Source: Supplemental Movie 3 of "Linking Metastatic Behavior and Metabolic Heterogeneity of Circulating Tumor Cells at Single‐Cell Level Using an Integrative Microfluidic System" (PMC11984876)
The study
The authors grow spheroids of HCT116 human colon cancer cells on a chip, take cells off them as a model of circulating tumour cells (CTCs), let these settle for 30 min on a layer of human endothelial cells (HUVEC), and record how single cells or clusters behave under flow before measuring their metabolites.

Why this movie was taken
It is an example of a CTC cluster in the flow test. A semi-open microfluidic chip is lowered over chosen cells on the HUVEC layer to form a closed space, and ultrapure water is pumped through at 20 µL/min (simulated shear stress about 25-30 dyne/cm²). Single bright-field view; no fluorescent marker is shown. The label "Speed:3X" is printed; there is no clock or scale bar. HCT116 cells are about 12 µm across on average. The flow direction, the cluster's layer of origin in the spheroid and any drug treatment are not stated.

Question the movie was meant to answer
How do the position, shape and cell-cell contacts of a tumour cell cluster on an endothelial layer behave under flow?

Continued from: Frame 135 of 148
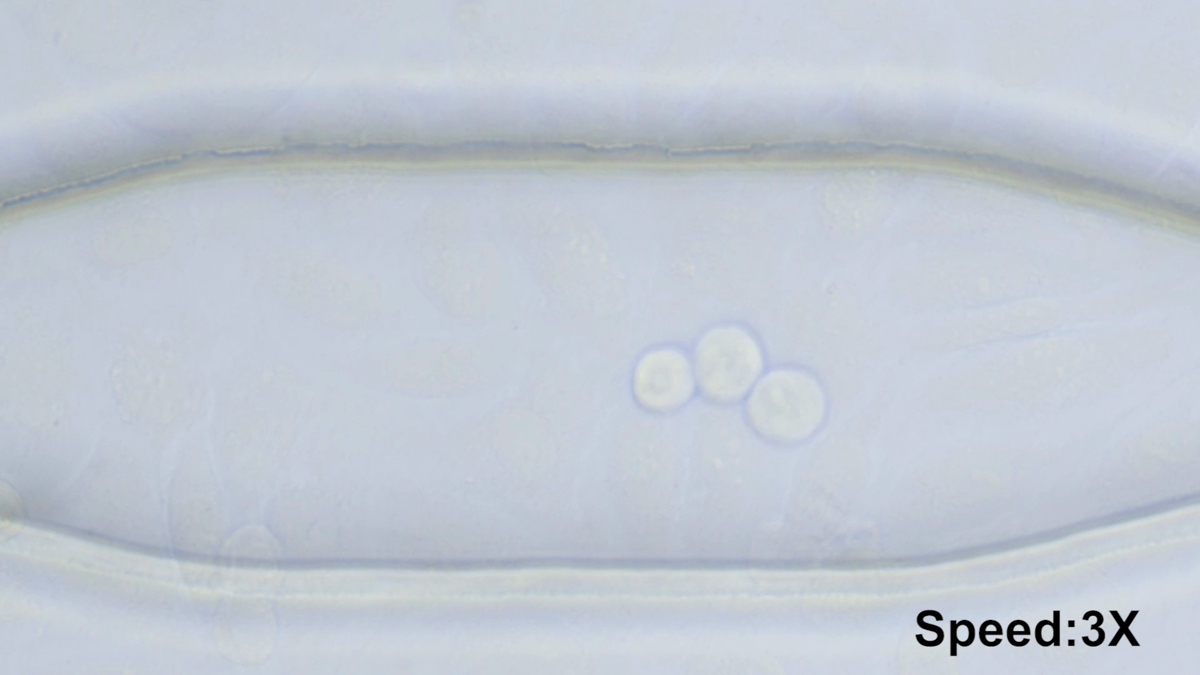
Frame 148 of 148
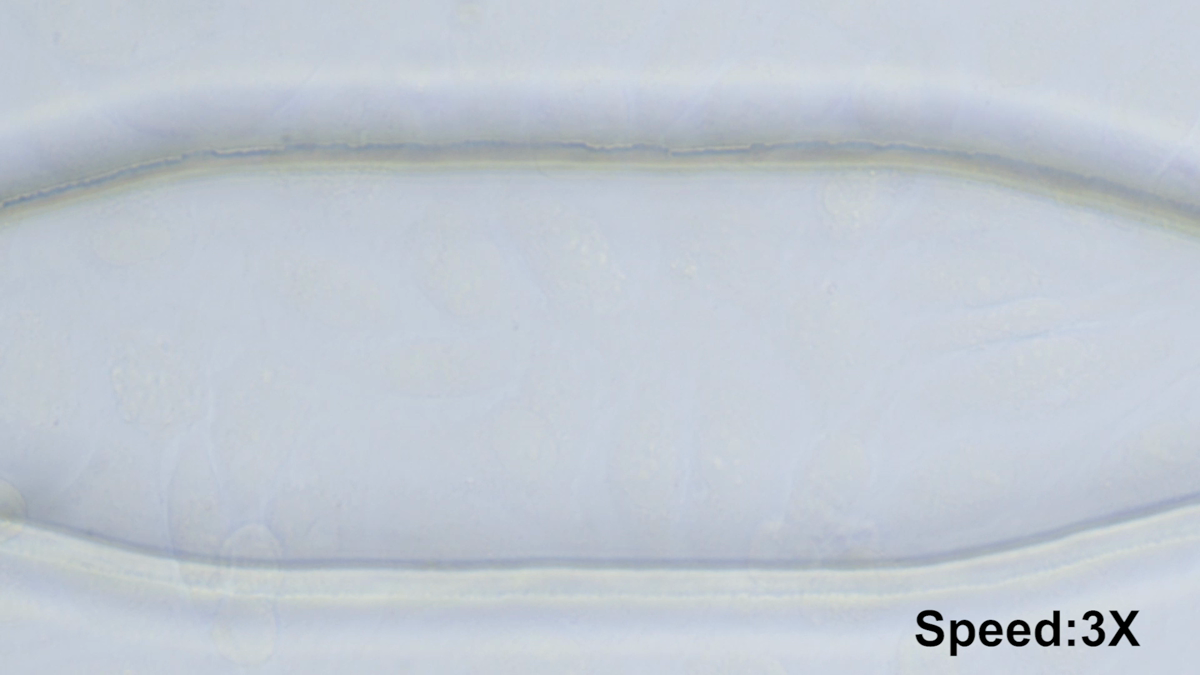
The cluster has lost its hold on the endothelium, and its cell-cell bonds outlast that hold for as long as it can be seen. The three HCT116 cells first creep about 2 µm along the chamber. Then, shortly before release, the small and middle cells lurch about 4-5 µm, while the outer cell advances only 2-3 µm and swings slightly sideways. The accelerating movement fits runaway adhesion failure, in which each lost bond loads the rest. The chain pivots with both contacts intact, so the last strong tether was probably under the outer cell, any firmer hold at the small end having already gone. Uneven drag on a turning chain could also make the outer cell lag.

All three are gone at the next view, fitting a final adhesion failure that let the flow sweep them off. The exit itself is not seen, so the cluster may have left whole or split on the way. Bursting in water is less likely, since no ghosts or remnants remain. The HUVEC granules stay in place, so the break probably occurred at the tumour-endothelial interface rather than by tearing away whole endothelial cells.

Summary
Three HCT116 cells form a chain held by two sets of bonds: tumour cell to tumour cell, and tumour cell to HUVEC. Flow loads both. There is no clock, so times are frames, and many frames repeat the one before, so brief pauses carry no information. At frames 22-24 the round, apparently unspread cells sit still. By frame 28 they have shifted 2-3 µm and then recoil partway through frame 33, probably on elastic tethers, while a small round body swings around the outer cell. Through frame 88 the cluster largely holds, but its cells swell steadily; other round bodies appear at the side wall and an endothelial edge there lifts. At frame 89 the cluster jumps 1-2 µm in the same step in which the small body disappears. To frame 135 it slips in fits along the chamber without recoil, turning at its joints. Just before frame 146 it accelerates, lurches, pivots on the outer cell and is gone, while HUVEC marks stay in place. The likely weak link is tumour-endothelial adhesion, which probably fails bond by bond under drag, osmotic stress or both.

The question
The movie answers partly. Position passes from near-stable (frames 33-88), through a jump and stop-and-go slip (frames 89-135), to loss by frame 146. The supplement names this mode rolling-stopping-detachment; marks inside the cells show no full turn, so rolling is not evident here. Shape stays round and smooth, with no visible spreading or protrusions; the small cell widens by about 10% and the two larger ones by about 15%. The chain straightens somewhat towards the chamber axis, then bends again as it releases. Both cell-cell contacts persist in every view of the cluster, although the small-middle overlap is drawn out to little more than a touch. Cohesion therefore outlasts endothelial adhesion up to release. The exit is unseen, so whole departure or break-up remains open. Flow onset and local force are not shown, direction is inferred only from the movement, and this is one cluster.

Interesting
1. The last tether was probably under the outer cell, because the other two lurched about twice as far while it lagged. One cell's adhesion may set a cluster's release. Confidence is low to moderate. Faster imaging with traction or integrin reporters, or mixing integrin-depleted and control cells, could test this.

2. The tumour cells swell early and slowly for ultrapure water: 10-16% in diameter, or roughly 35-55% in volume if they stay spherical. Centres of neighbours move apart too, so focus alone cannot explain it. In other work, epithelial cells in distilled water swell at once and form vesicle-like bodies (PMC7750460), so residual medium may dilute the water here, or the cells may regulate volume. In the paper's stable-adhesion movie, at half the flow rate, a single cell widens by over 30% and stays attached, so swelling alone need not detach a cell. I am confident of the swelling, but not of its pace-setter. A tracer dye in the water, isotonic buffer and blocking volume-regulated channels would separate these.

3. A round body appears abruptly at the upstream wall at frame 33, in the same step as the cluster's recoil, and stays; a pair appears at frame 39, and its lower member slides beneath the wall edge and pales but keeps its rim. The abruptness favours carried cells trapped in slow wall flow; swollen HUVECs or blebs remain possible. Confidence is low to moderate for arrest, and lysis is not shown. Tumour-cell and HUVEC labels plus a viability dye would decide.

